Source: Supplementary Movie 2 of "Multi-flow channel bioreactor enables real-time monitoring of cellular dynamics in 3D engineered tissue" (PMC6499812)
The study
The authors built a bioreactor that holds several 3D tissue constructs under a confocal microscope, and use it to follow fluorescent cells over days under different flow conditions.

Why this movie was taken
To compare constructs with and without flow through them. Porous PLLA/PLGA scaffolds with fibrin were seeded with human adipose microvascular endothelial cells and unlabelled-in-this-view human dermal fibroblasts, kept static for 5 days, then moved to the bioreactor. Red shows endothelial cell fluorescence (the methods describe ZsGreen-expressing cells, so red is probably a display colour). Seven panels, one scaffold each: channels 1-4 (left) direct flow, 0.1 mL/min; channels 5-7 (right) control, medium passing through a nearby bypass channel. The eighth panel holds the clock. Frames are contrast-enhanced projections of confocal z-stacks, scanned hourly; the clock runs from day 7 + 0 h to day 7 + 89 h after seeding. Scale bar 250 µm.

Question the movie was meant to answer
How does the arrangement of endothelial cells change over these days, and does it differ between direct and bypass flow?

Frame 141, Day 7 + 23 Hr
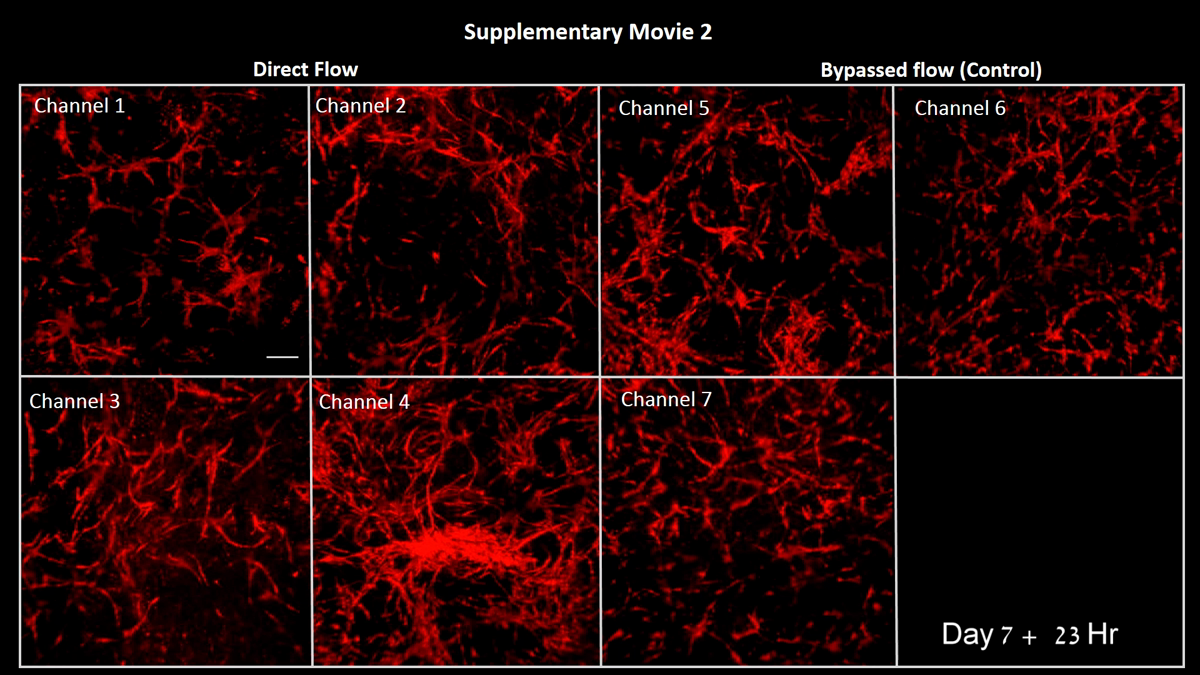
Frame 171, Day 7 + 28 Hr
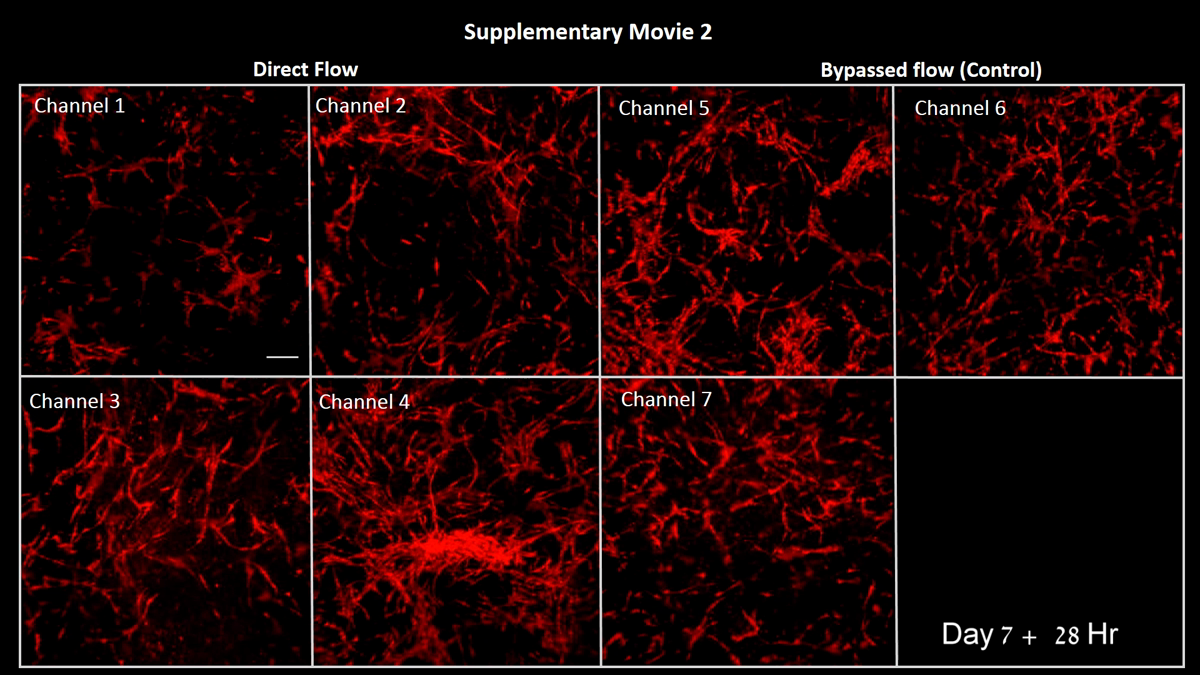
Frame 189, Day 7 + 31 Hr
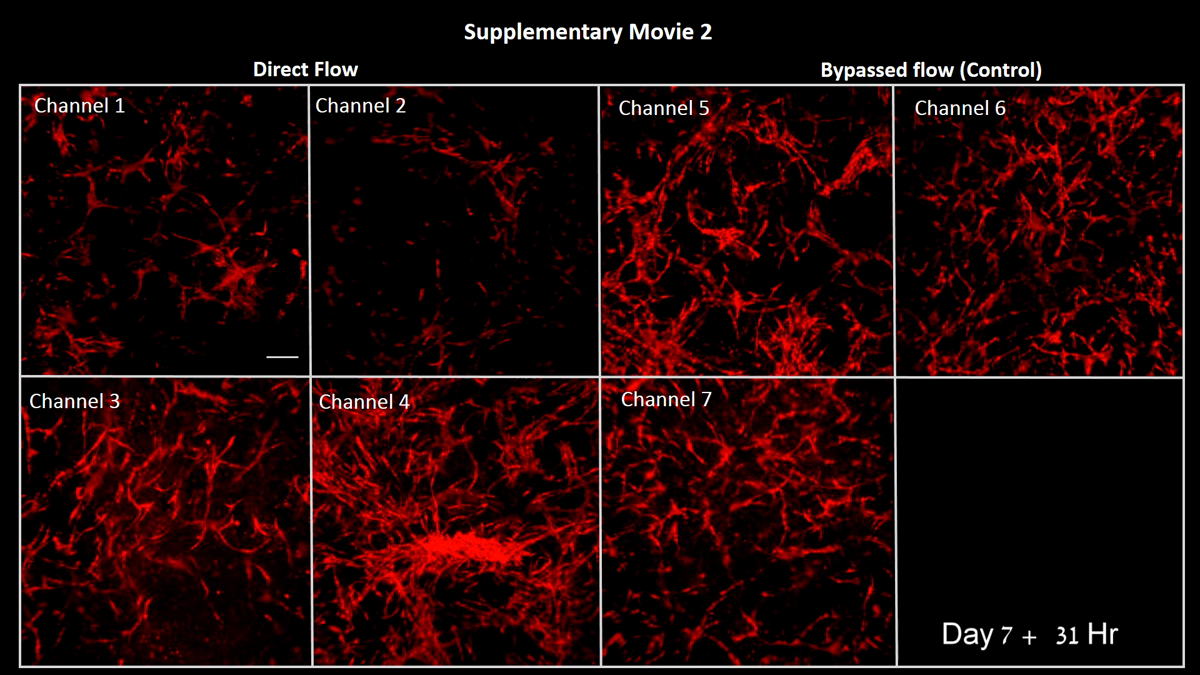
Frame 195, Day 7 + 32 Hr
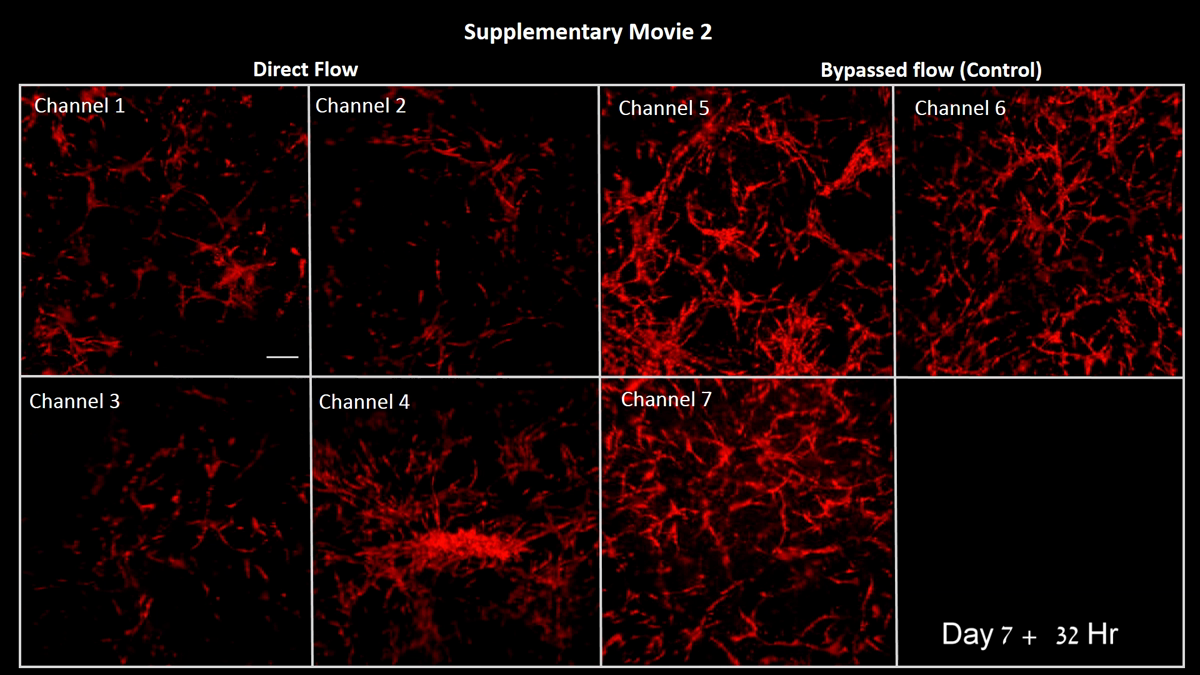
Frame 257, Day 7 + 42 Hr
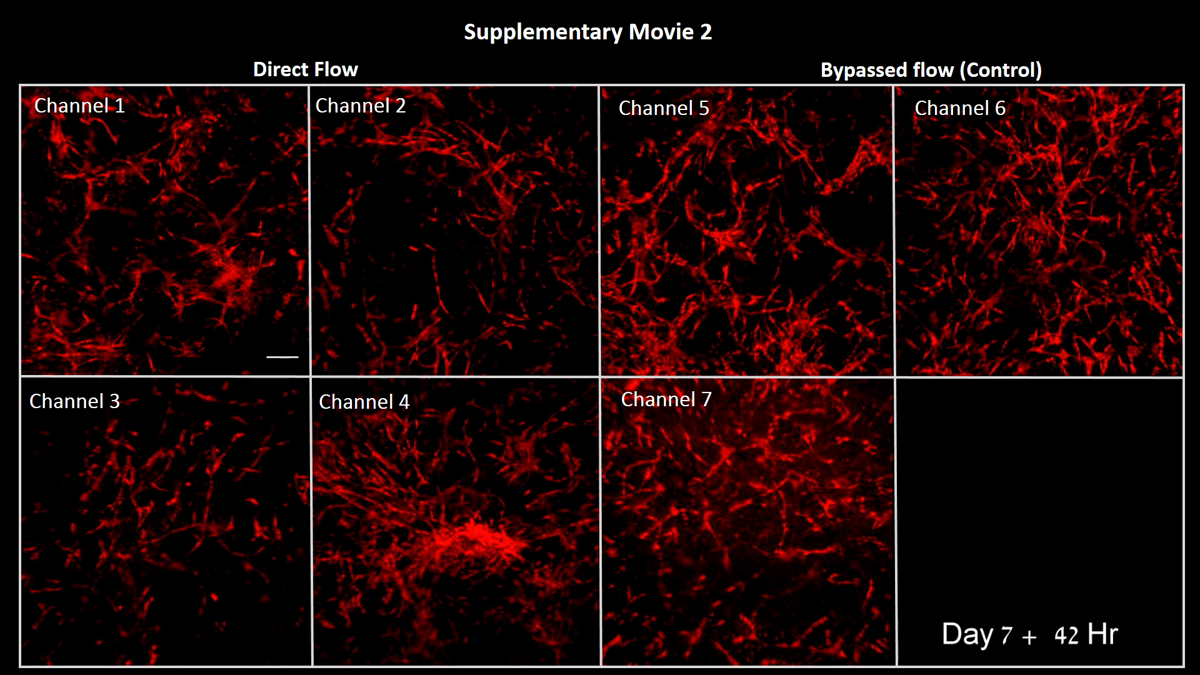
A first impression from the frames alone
The aggregate moves in two phases: its rear draws in while its front stays put for about 40 h, then the front advances. Seen: from about 20 h to 61 h the leading end of the dense mass stays near three quarters of the field width, while its rear end draws in and the mass shortens from an elongated body to a small core. From about 61 h the front itself advances and reaches the field edge by about 83-85 h. My rough contact-sheet estimate for that second phase is 20 µm per hour. The notes describe core travel from 42 h, but much of the early travel looks like rear retraction against a fixed front. Inference: cells stored tension against a pinned front (anchor, strut or dense fibrin), which then gave way or was remodelled by proteolysis, or the cells switched from compaction to collective crawling. The companion tracking, about 31 h long, would miss the advance.

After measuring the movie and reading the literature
Steady clump overtakes mass tip, mimicking release
In one engineered tissue, the front of a dense mass of vessel-lining cells seems to stay put for about 40 hours and then move off, but a compact knot inside the mass was already travelling at about 20 µm per hour and appears simply to overtake the slow tip that had been the front.

What was counted is one dense endothelial mass, in one of seven constructs. No independent repeat exists: Movies 1 and 3 show the same constructs, and the clusters I tracked in channels 1 and 5 stayed nearly in place. Cause cannot be tested here, because fibroblasts, fibrin and depth are not visible.

The first reader saw the front of this mass held for about 40 h and then let go. The description broadly holds. The outer edge is still from 20 to 40 h (-1.4 µm/h), creeps at 5.4 µm/h from 40 to 60 h, and moves at 18.6 µm/h from 61 to 78 h, reaching the panel edge near 83-85 h. The rear draws in at 14-26 µm/h. Drift is 1.4-4.2 µm/h, too small to make the advance. The rise is gradual: breaks at 38 and 67 h fit better than one.

The interpretation, a pinned front that stores tension and is released, is not supported. The edge is not one structure. Early it is the lower tip; later it is a bright nodule some 300-450 µm higher in the picture. That nodule was already travelling: 21.1 µm/h from 46 to 61 h and 19.3 from 61 to 78 h, no faster after the supposed release. The gap from core to front closes from 290 to 65 µm, after which the front has the core's speed. The lower tip creeps at 4-6, later 9-10 µm/h. Movie 1's rendering of the same recording, matched frame by frame, gives core 20.8 then 19.4 and front 4.6 then 19.8 µm/h. The simplest account is an overtaking.

Several measurements go the other way. Core speed wobbles between about 14 and 24 µm/h over shorter windows. The tip also quickens after 60 h, and the front reaches about 30 µm/h late, when the gap reopens to 113 µm. The early plateau depends on cut-off, and in Movie 1's contrast the early front slopes at 9.1 µm/h. Movie 1 skips Movie 2's hours 32-39 with its clock running on, just where direct-flow panels dim, so timing there is uncertain.

The paper plots vessel length, angles and about 29 h of tip-cell movement, not this mass. The nearest paper describes endothelial clusters forming and thinning in similar constructs; travelling aggregates are known in fibroblasts and cancer cells. What remains new is a single example of an endothelial core overtaking its own mass.

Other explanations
1. Pinned front storing tension, then released or freed by proteolysis (first reader): about 8%. For: front still, then moving; lower tip quickens from 4-6 to 9-10 µm/h. Against: core and rear speeds do not jump at 61 h, the rise is gradual, and a different part becomes the edge. Force, anchors and fibrin were not imaged, so pinning itself is untested. 2. Sharp switch from compaction to crawling: about 8%. Against: the core already moved about 20 µm/h from 46 h. 3. Stage or whole-construct drift: under 3% (1.4-4.2 µm/h; other channels drift differently). 4. Display scaling, saturation, z-stack reset or skipped hours: under 5% for the advance after 46 h, but they do affect the early plateau. 5. Projection: the core may pass above or below the tip; this would still be an overtaking in the picture, and is untestable in 2D. 6. Pull by something outside the field: open; streaks ahead of the core also move right. 7. Direct flow as driver: cannot tell; flow is called vertical, and only 1 of 4 direct-flow constructs shows such a travelling mass by eye.

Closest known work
Nearest: PMC4673462 (passages opened), same type of scaffold co-culture: endothelial cells migrate and form clusters over 4 days, then sprout and thin into a network. Left as new: only that one late mass contains a core that travels about 0.7-0.8 mm and overtakes the mass's tip. PMC7648088 (passages opened): fascia fibroblast aggregates move as groups, coalesce and contract skin; other cell type. PMC10483614 (passages opened): cancer-cell clusters move directionally and coalesce in 3D, myosin needed for bulk movement; tumour cells. PMC6590889 and PMC2672076: search abstracts only.

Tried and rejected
Backward blob tracker from 70 h slid from core to lower tip before about 54 h. Guided nodule tracking: wrong speed guesses of 12 and 30 µm/h partly recovered the motion, a zero-speed guess lost it, so I relied on the unguided maximum. Patch flow maps underestimated the core (medians 2-3 µm/h) and served only for surroundings. My first Movie 1 measurement (early front 15.8 µm/h, core before 61 h failed at -36) was wrong because the panel is cropped 24 px lower and 10 px right, and its clock skips hours; after frame matching (correlation about 0.83) it agreed from 40 h on. Core slopes for 20-40 h in Movie 1 (30-64 µm/h) are hot-spot jumps and not used. Broken-stick alone does not prove two phases.

